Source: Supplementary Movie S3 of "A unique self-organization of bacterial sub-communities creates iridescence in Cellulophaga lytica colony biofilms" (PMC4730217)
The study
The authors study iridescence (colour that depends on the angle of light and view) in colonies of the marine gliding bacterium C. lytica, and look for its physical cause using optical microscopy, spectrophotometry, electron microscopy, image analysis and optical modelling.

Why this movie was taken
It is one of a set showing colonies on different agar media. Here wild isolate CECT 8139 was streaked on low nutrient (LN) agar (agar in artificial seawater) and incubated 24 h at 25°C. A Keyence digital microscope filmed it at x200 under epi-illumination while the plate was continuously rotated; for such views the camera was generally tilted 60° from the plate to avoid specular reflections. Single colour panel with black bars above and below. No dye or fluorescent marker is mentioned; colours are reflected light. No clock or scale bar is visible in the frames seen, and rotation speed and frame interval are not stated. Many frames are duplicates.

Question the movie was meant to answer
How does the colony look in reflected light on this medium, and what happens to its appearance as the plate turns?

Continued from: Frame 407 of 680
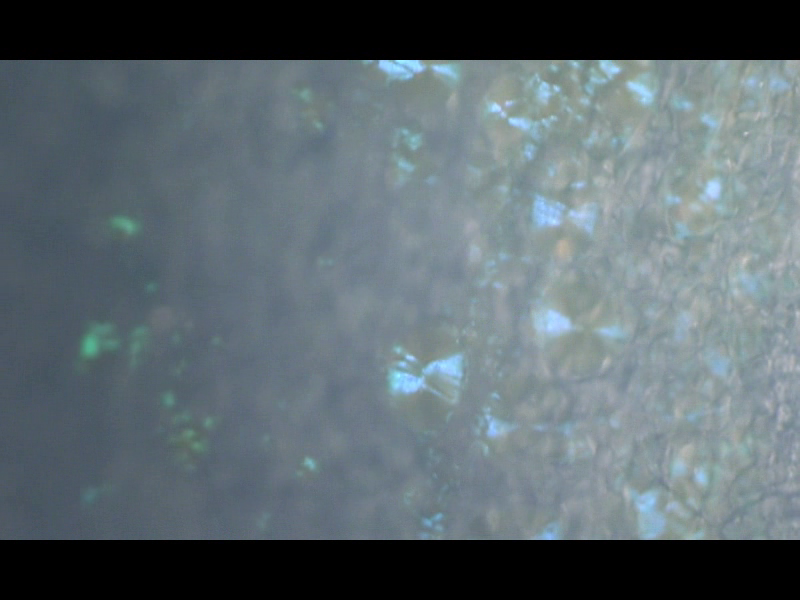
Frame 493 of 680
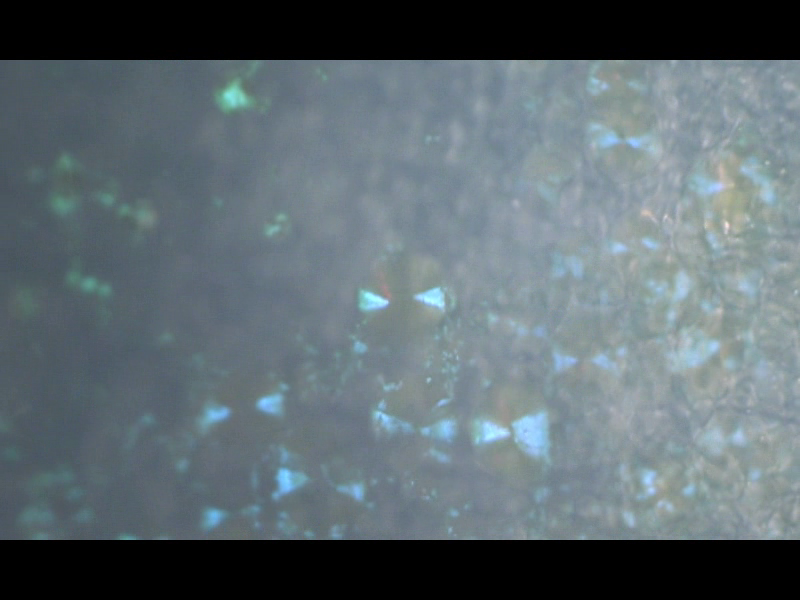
The biofilm turns nearly 60° more clockwise as an intact sheet, and the clean domain also repeats itself after half a turn. Its wedges lean steeply with the sheet early on, then quickly re-form as a level bow-tie. The blunt block seen near frame 201 now fills the opposite wedge, just where a half-turn carries those cells. The block is therefore a lasting feature of one sector of the domain, which reflects both facing the camera and facing away.

The large upper domain loses its barred fans to compact, widely separated wedges, and its lean eases. Both domains end with faint long-wavelength streaks in their dull sectors, again suggesting narrow packets with different tilt or spacing. Beside them, a one-sided domain develops a second wing.

On the dark side, scattered spots consolidate into one bright patch, probably as similarly aligned packets reach the reflecting direction together. Newly arriving paired domains there reflect shorter wavelengths than patches farther up the same side, so local tilt or spacing probably adds to the viewing geometry that dominates the gradient.

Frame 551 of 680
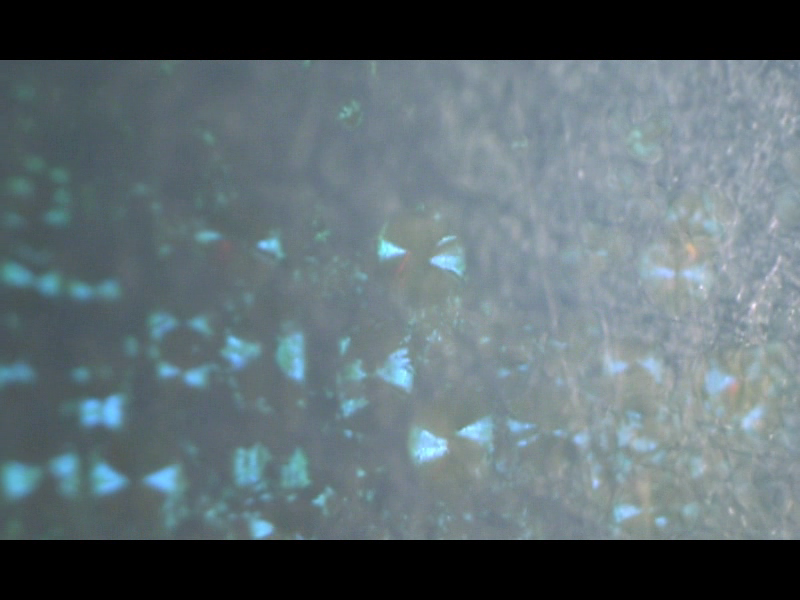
The biofilm turns about another 30° clockwise as an intact sheet, and arriving cells give a clean test of centred order. On the dark side, two neighbouring paired domains form a chain. The line joining them swings by roughly 25° with the turn, yet the inner pair stays level and the outer one tilts only partway. Each domain therefore has its own centre of alignment. Nearby, four lobes surround a dull round area; this may be two abutting domains or one whose packing reflects from extra sectors.

The chain and the four lobes shift toward longer wavelengths as they ride up this side. Since the same domains change colour, viewing geometry clearly contributes, though local tilt or spacing may still add to it.

The clean domain quickly leans against the turn and its broader wedge switches sides, whereas the large upper domain leans with the turn and its right wedge splits. The latter's long-wavelength streak is replaced by one in the opposite dull sector, so more than one packet there meets that condition.

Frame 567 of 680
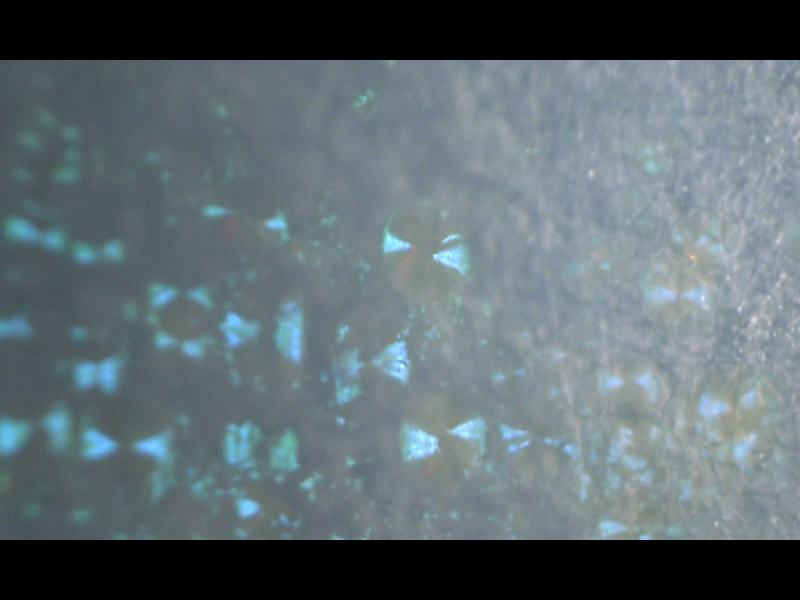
The biofilm turns only about another 5° clockwise as an intact sheet, so most sectors keep reflecting, and the clearest changes come from packets with a narrow angular range. The large upper domain holds its leaning wedges while the long-wavelength streak in its dull sector lengthens outward from the tip of its left wedge. The clean domain, whose wedges stay unequal, gains a faint streak of its own below its broader wedge, again fitting narrow packets with a different tilt or spacing.

On the pale side, a domain that was mostly one wedge beside a long-wavelength spot gradually becomes three lobes around a dull middle, as that spot weakens. Its dull sectors were therefore ordered but misoriented, with packets too mismatched to make a simple bow-tie.

On the dark side, the chain's axis follows the turn while its inner pair stays nearly level. The four lobes keep their arrangement; so small a turn cannot tell whether they are one domain or two.

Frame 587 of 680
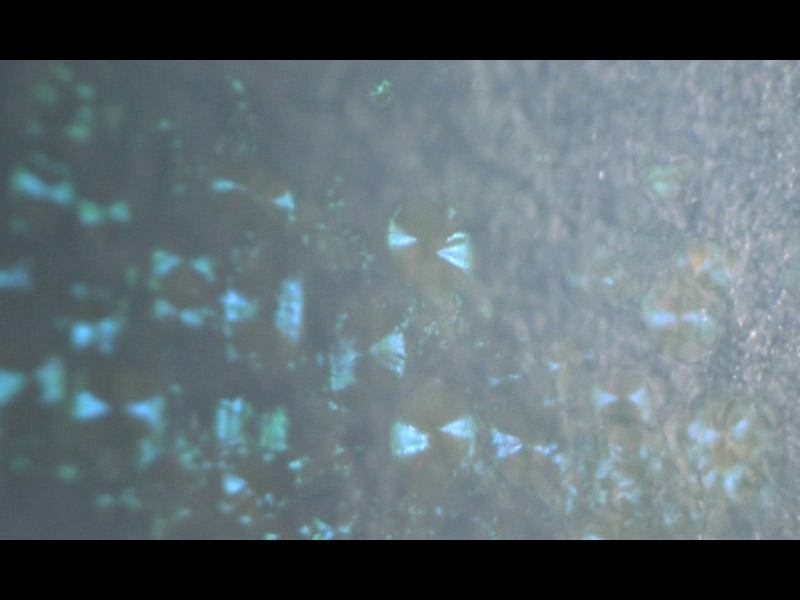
Only about 5° more clockwise turn passes, with the biofilm moving as an intact sheet, and the packets that reflect long wavelengths again prove the most direction-sensitive. The large upper domain's streak dims and broadens without vanishing, while the clean domain's faint streak strengthens partway through and then nearly disappears. Their main wedges stay bright, leaning in opposite directions, so the streaks come from narrow packets that satisfy a different diffraction condition. On the pale side, another domain's long-wavelength spot instead broadens into a diffuse patch, as if less uniformly tilted or spaced cells are coming into the reflecting direction.

Between the two main domains, an irregular domain's frayed left wing gradually fills into a more continuous but dim block. Its gaps were therefore probably misoriented packets, not missing cells.

On the dark side, the chain again tilts less than the line joining its domains and shifts toward longer wavelengths as it rises. The line between the upper and lower pairs of the four-lobed group follows the turn, but this still does not separate one domain from two.

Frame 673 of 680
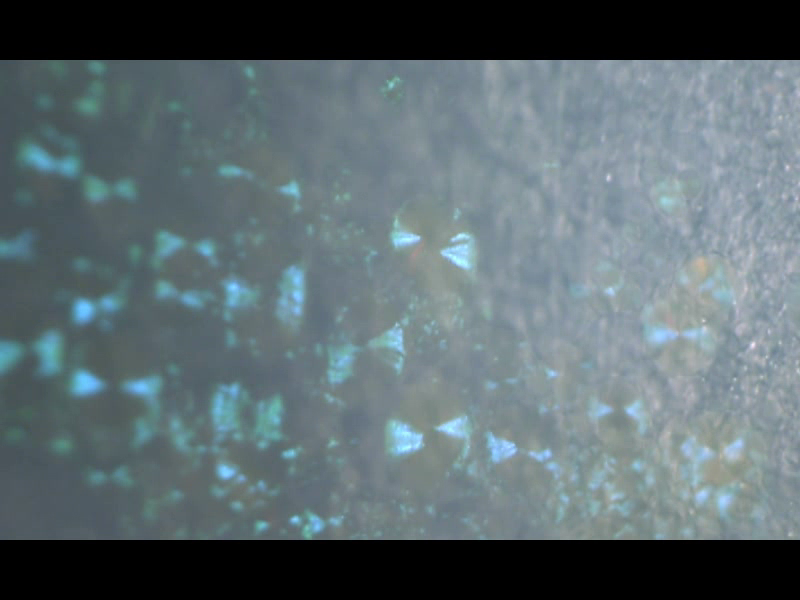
The biofilm makes one last small clockwise turn of about 3°, completed early in this interval, and its reflection pattern then stops changing. That fits a fixed alignment whose appearance depends on viewing geometry. It does not mean the cells are still. In the study's close-up of an iridescent zone on this medium (Movie S8), individual rods keep gliding while the curved alignment around them largely persists over about 40 s. The stretch here may also contain repeated frames, and its real duration is unknown.

During the brief turn, the two main domains keep their oppositely leaning wedges, so their bright sectors tolerate several degrees of misorientation. The large upper domain's long-wavelength streak becomes a little more distinct, again suggesting a narrow packet near its reflecting direction, while the clean domain shows hardly any. On the pale side, a small paired domain changes from raised wedges to a slimmer, more level bow-tie, as expected when neighbouring sectors take over around a centre. The three-lobed domain beside it also shows clearer lobes around its dull middle, so its packets remain ordered but mismatched. The four-lobed group on the dark side keeps its arrangement and is still unresolved as one domain or two.

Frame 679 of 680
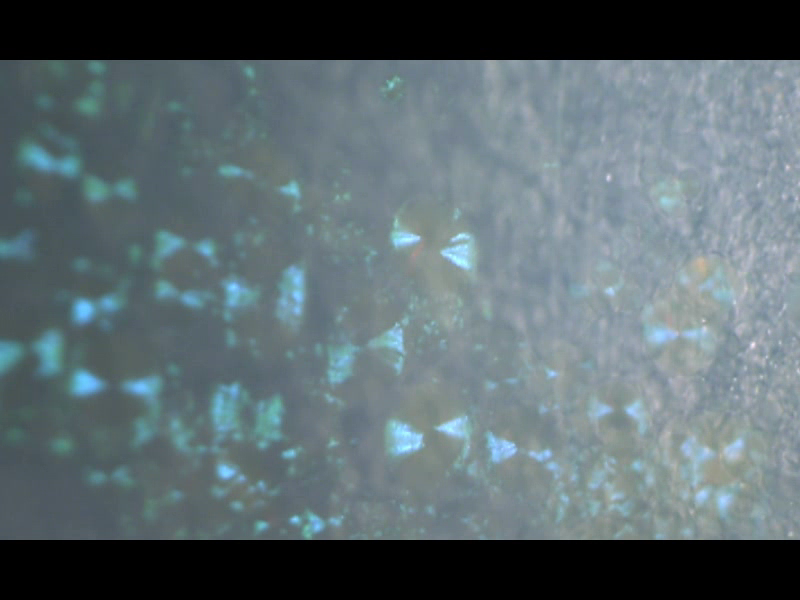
The biofilm shows no visible change here: the plate is still, and each domain keeps the same reflecting sectors, including the level bow-tie at the pale margin and the long-wavelength spot in the domain touching it. With viewing geometry constant the colour pattern holds, as expected if a stable alignment sets it. Cells may still glide along that alignment without changing the pattern.

Over the whole movie the plate makes nearly one full rotation, about 350°, and the clearest domains kept a bow-tie roughly level through most of it. Their cells are therefore probably ordered around centres in nearly every direction, with misaligned packets causing the leans, splits and unequal wedges. Both main domains repeated their short-wavelength patterns after half a turn with the sides exchanged, as flat-lying rods alike at both ends would. Their clear long-wavelength streaks did not return half a turn later. A flat packet with wider spacing should light twice per turn, so this favours tilted packets. Whether rods lie along circles or radii would need electron microscopy of these domains.

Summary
*Cellulophaga lytica* forms a biofilm here whose colour probably comes from the packing of its cells. Other work shows closely packed rods in polycrystalline layers in this species (PMC10425352) and local hexagonal packing in a related gliding bacterium (PMC7276552); individual rods are not resolved in this movie. After a day on low nutrient agar, bright short-wavelength reflection comes from scattered domains in duller biofilm, many showing two opposed wedges (frame 1). The biofilm turns clockwise as an intact sheet, by about 150° at frame 235, 245° at frame 407 and 350° by the end. The clearest domains keep their wedges roughly level, so successive sectors of cells take over the reflection. After half a turn both main domains repeat their patterns with the sides exchanged (frames 57 and 369, 201 and 493): each packet reflects twice per turn, as flat-lying rods alike at both ends should. Irregular domains fray, split or go dull and then refill, suggesting misaligned packets. Narrow long-wavelength streaks come and go (frames 105, 235, 493) without this half-turn return. Turning stops by about frame 601 and the pattern holds. A fixed alignment seen from changing directions explains this; it does not mean that cells are still. Real elapsed times are unknown.

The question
On low nutrient agar the colony reflects light in patches, not as a uniform sheet. Bow-ties and irregular spots, mostly at short to middle visible wavelengths, lie among dull biofilm, with a domain-poor sector that turns with the plate. The pale and dark sides stay put and are lighting. As the plate turns, domains ride around with the colony while the best bow-ties keep nearly the same direction relative to the camera (frames 1, 105, 201, 493). Less regular patches flash on and off, and some domains change wavelength as they cross the field (frames 407, 551), a gradient that mostly stays with the view. On cytophaga agar (Movie S2), by contrast, finer and denser glitter spans short to long wavelengths and its colour bands turn with the colony. The near-return of the pattern by frame 679 shows that appearance depends on orientation. The movie answers the descriptive question clearly. It only partly addresses the physical cause, because cell packing is inferred and lighting varies across the field.

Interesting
First, many domains appear ordered around a centre, some within visible rounded bodies. Each may have grown from a founder cluster, or formed where gliding cells circled. In the study's close-up on this medium (Movie S8), rods glide along sweeping curves while the alignment largely persists, and in another strain glitter centres formed within about half an hour in a moving colony, perhaps as layers stacked (PMC3531331). I am fairly sure of centred order; the origin is a guess. Time-lapse from plating and electron microscopy of single domains would test this and show whether rods follow circles or radii.

Second, narrow long-wavelength streaks appear in otherwise dull sectors, and those clear enough to follow did not return half a turn later, unlike the wedges. A flat packet with wider spacing should return, so tilted packets are more likely; tilted domains are inferred in the related bacterium (PMC7276552). Wider cells go with longer wavelengths in this species (PMC10425352), so spacing may still contribute. Angle-resolved microspectroscopy, followed by sectioning the same spot, could decide.

Third, order stays patchy: opposite wedges are often unequal, and dull biofilm separates domains. Low nutrients may limit cell density and so keep order local. Poor gliding is a less likely cause, because cells glide on this medium (Movie S8) and it is rich media that inhibit gliding and iridescence, while a gliding-negative mutant is nearly non-iridescent (PMC3531331). Varying nutrients while measuring domain size and cell density would test it.

